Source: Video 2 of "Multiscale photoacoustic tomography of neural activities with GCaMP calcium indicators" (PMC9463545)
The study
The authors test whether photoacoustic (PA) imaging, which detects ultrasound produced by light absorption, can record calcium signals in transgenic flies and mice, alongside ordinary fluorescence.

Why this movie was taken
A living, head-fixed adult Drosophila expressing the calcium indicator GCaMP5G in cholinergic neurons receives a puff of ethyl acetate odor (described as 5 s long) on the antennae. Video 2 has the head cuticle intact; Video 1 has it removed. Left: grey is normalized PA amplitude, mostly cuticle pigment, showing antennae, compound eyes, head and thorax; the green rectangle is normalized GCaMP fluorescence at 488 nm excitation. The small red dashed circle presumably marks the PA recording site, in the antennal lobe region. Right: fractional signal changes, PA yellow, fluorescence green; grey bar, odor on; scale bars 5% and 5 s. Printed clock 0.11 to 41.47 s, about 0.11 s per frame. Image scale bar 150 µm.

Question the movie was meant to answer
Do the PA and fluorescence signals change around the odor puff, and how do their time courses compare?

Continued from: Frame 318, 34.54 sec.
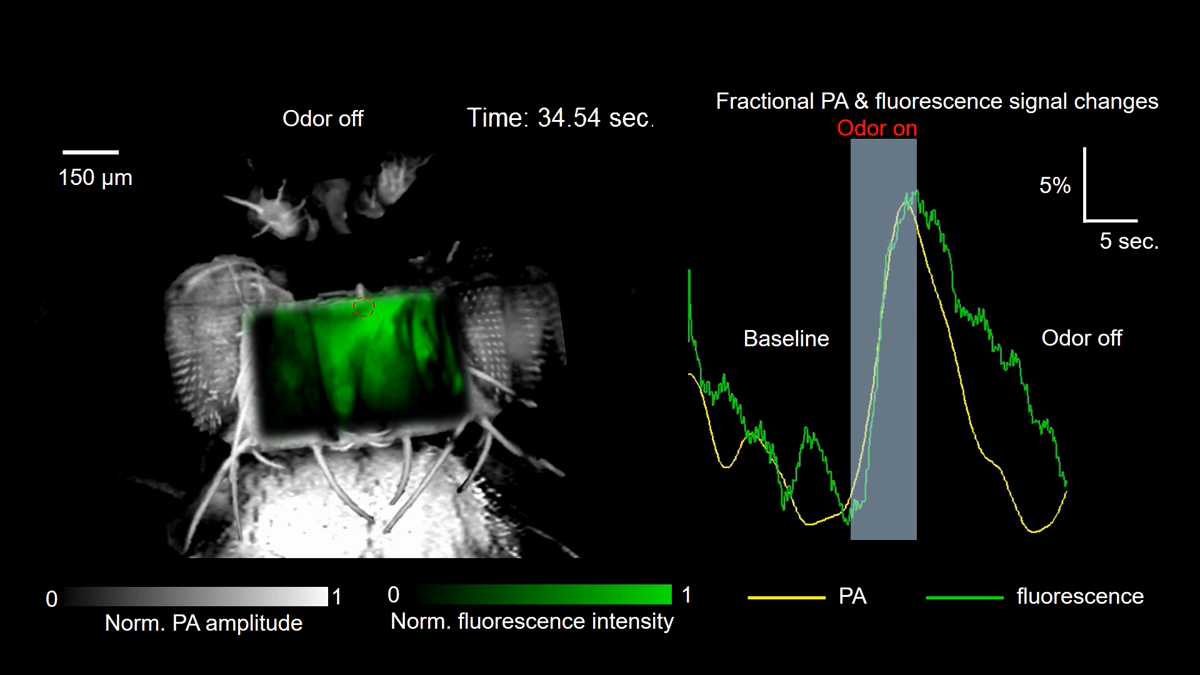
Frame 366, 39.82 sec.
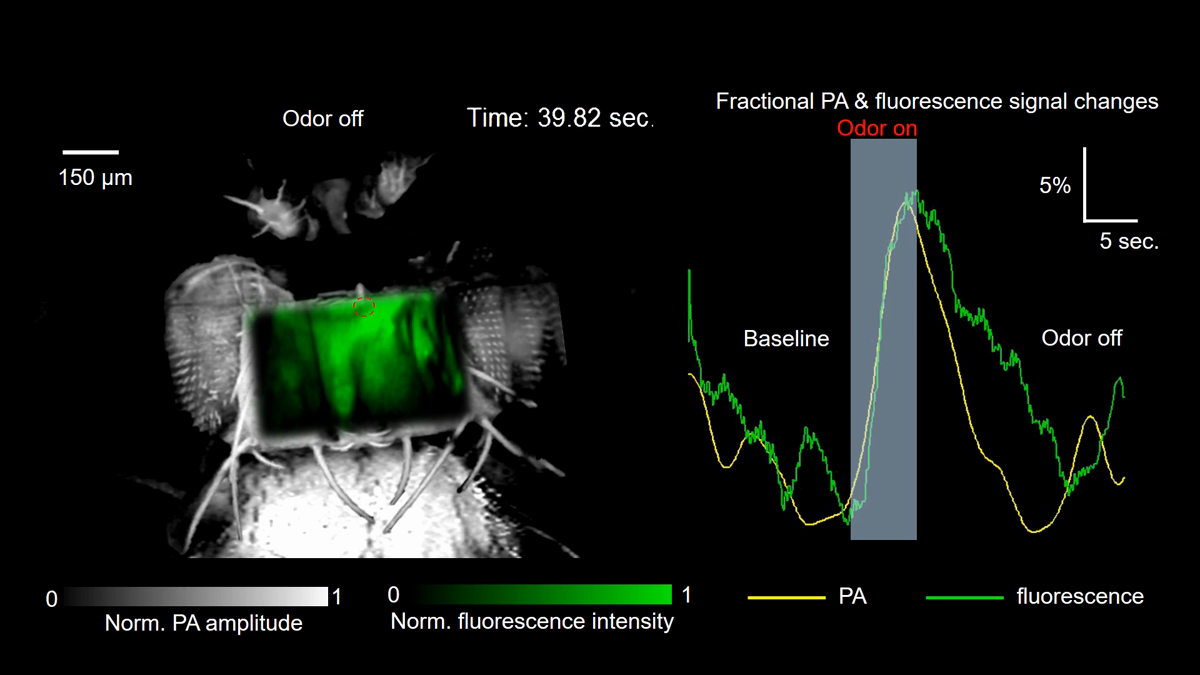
The fly's cholinergic neurons do not settle after the odor response. GCaMP fluorescence bottoms near 34.8 s, creeps up about 2% over the next 2.5 s, climbs another 6% by 39.4 s, then turns down. With no marked odor, and some 18 s after the puff ended, this is late for an ordinary odor-off response. A spontaneous burst is possible; in other fly recordings walking raises activity across most of the brain, including in cholinergic neurons, whereas grooming changes it only locally [PMC10168698, PMC6395010]. The whole imaged head brightens from about 38 s, and the dark streaks do not shift sideways, so lateral brain movement is unlikely, though a change in depth or in light remains possible. Bleaching cannot cause a rise.

PA extends its rebound to about 8% above its low, peaks near 36.7 s, then loses over 4% as fluorescence climbs. This is far larger than any upward swing of PA before odor, but the opposite directions still argue against one shared calcium signal. Fluctuations of roughly 8% also leave the odor response, though larger, less secure from a single trial.

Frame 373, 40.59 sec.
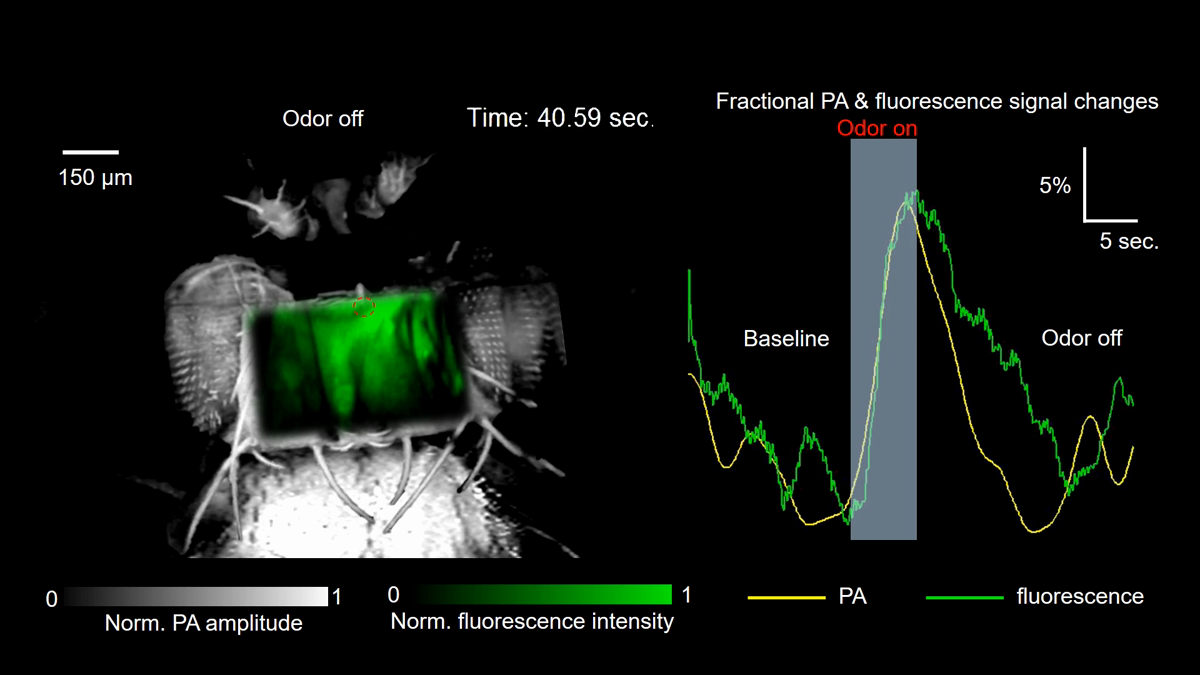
The fly's cholinergic neurons stay above their post-odor low, but the late calcium-like rise has stopped growing. GCaMP fluorescence at the recording site loses only about another 0.5%, most of it early, then flickers roughly 2% below its 39.4 s peak. Renewed firing may be ending, with the remaining input and calcium clearance briefly in balance, but under a second is too short to establish a decay. The central head keeps its brightness and streak pattern, so no new region is recruited and no large brain shift is evident.

PA turned up near 39.3 s, just as fluorescence peaked, and has regained about 2.5%. If PA led fluorescence by a fixed 3 s or so, the post-odor lows and the late peaks would line up, but the odor response would not, because there the two climbed nearly together. PA would also have to lead a signal it is supposed to share. Slow drift, movement or smoothing therefore probably shapes the late PA swings more than neuronal calcium does, though different sampled tissue cannot be excluded.

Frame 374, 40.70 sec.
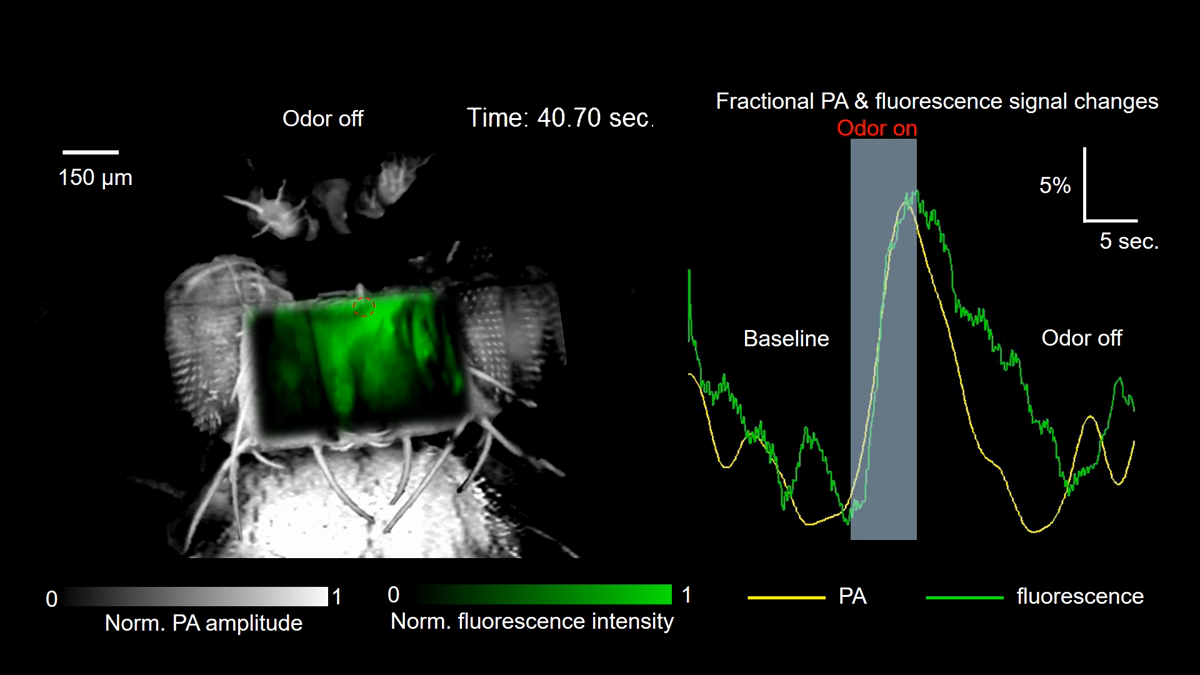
The fly's cholinergic neurons may be leaving the late active phase, but what the head image shows here is too abrupt to be read as calcium alone. Within 0.11 s every imaged part of the head dims together, returning most of the way to its level before the late rise, while the streak pattern stays in place. GCaMP fluorescence in the trace falls only about 0.3% over the same step, as a smoothed curve would. No region is singled out, so no particular neurons can be said to have fallen silent.

Firing can stop that fast, but calcium clearance and unbinding from GCaMP5G would normally spread the loss over longer. A drop in 488 nm light, a jump in depth or video compression would look the same, and any of these would also cast doubt on the late rise that it reverses. PA gains roughly another 0.4%, continuing the smooth climb that began near 39.3 s, and still lacks a matching fluorescence rise.

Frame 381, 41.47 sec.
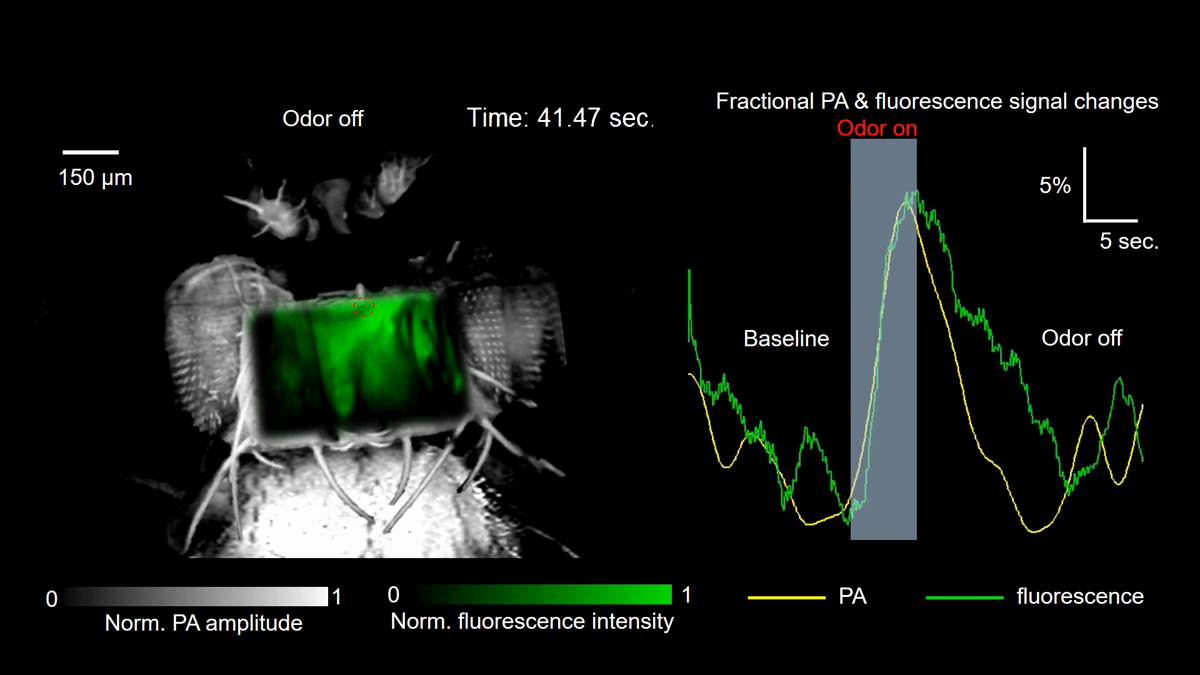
The fluorescence trace now records the end of the late rise, but the fly's neurons need not be losing calcium throughout this interval. The trace at the recording site falls by about 3.5% in under 0.8 s, leaving it some 5.5% below its 39.4 s peak with roughly 70% of the late rise undone, so the balance suggested at 40.59 s was only a pause. The head image, having dimmed at 40.70 s, loses little more, so smoothing probably stretches that single drop across the trace. If firing stopped, GCaMP5G could follow the trace's slope; the abrupt, uniform dimming of the head leaves changed light or depth just as likely. The dark streaks do not shift sideways, and bleaching would not by itself explain so sudden a drop.

PA climbs about 2.5% over the same time, crosses fluorescence near 41 s and passes its previous late peak. One calcium change in the same cells should not drive them apart, favoring drift, movement or smoothing in at least one channel.

The recording ends without a stable resting level. The shared climb during odor remains the best evidence for a calcium response, but the late swings warrant repeated trials and no-odor controls.

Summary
Ethyl acetate activates receptors on antennal sensory neurons, whose cholinergic axons excite projection neurons in the antennal lobe. Calcium enters as these cells fire, and calcium-bound GCaMP5G absorbs more 488 nm light and fluoresces more.

Before odor, both signals wandered. Fluorescence lost more than 10% overall, probably partly through bleaching, but also rose about 5% near 11 s unprompted. The odor marker ran from about 14.8 to 20.9 s. The fluorescence trace stayed nearly flat until about 16.4 s, then climbed roughly 20% to a peak near 21 s; the head image brightened from about 17.2 s, everywhere within about 0.2 s. PA began rising before the marker, joined the steep climb and peaked near 20 s.

Recovery was reversible but unequal: PA lost half its rise by about 24.6 s, fluorescence only by about 28.5 s. Fluorescence reached its low near 34.8 s, rose 7 to 8% by 39.4 s, then fell, with the whole head dimming abruptly at 40.70 s. PA fluctuated out of step, and neither signal had settled by 41.47 s.

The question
Partly. Both signals rise by about 20% during the marked odor and fall afterward. The 15.29 s frame shows the unstable baseline and the first upturn, and the trace at 24.09 s shows the shared climb and early recovery. The time courses match best from about 17.4 to 20 s. PA then peaks slightly earlier and recovers several seconds sooner; by 39.82 and 41.47 s the late changes run in opposite directions.

The companion recording with the cuticle removed (Video 1) also shows both signals rising by more than 20%, but there PA trails fluorescence by about 2 s, both rising and falling. The shared response therefore repeats, while the order of the two signals does not.

This supports a shared calcium-dependent signal. However, PA's upturn precedes the marker, probably through smoothing, and neither recording includes a no-odor control. No sideways tissue shift accompanies the response, but swings of roughly 8% leave movement in depth, light drift or filtering possible.

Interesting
1. Fluorescence outlasts PA after odor here, yet PA outlasts fluorescence in the companion recording. A faster-clearing group of neurons under the PA focus could explain one but not simply both, so sampling site, filtering or drift is likelier than a fixed property of the cells. Confidence is moderate. Test with unfiltered repeated trials, a calcium-insensitive GFP, and two-photon imaging of the antennal lobe.

2. Fluorescence rises without marked odor near 11 s and again by 39.4 s. Spontaneous or walking-linked activity is possible, since walking recruits cholinergic neurons across the brain in other recordings [PMC10168698]. The streaks do not shift, which argues against lateral movement, but the second rise ends in a single 0.11 s step across the whole head, probably too abrupt for calcium clearance and GCaMP5G unbinding. Confidence that these rises are neural is low. Test by filming legs and proboscis, monitoring the 488 nm light, adding a calcium-insensitive red reference, and silencing firing with tetrodotoxin.

3. Brightening appears across the imaged head nearly at once, more than 2 s after the marker, whereas fluorescence in the companion recording climbs within about 1 s. The lag may therefore reflect odor delivery rather than slow neurons. Odor does engage the antennal lobe, lateral horn and mushroom body in other flies [PMC6395010], but scattering through intact cuticle could spread one source. Confidence is low about location. Test with clean-air puffs, Orco mutants, GCaMP restricted to single cell types, and a photoionization detector timing odor arrival.

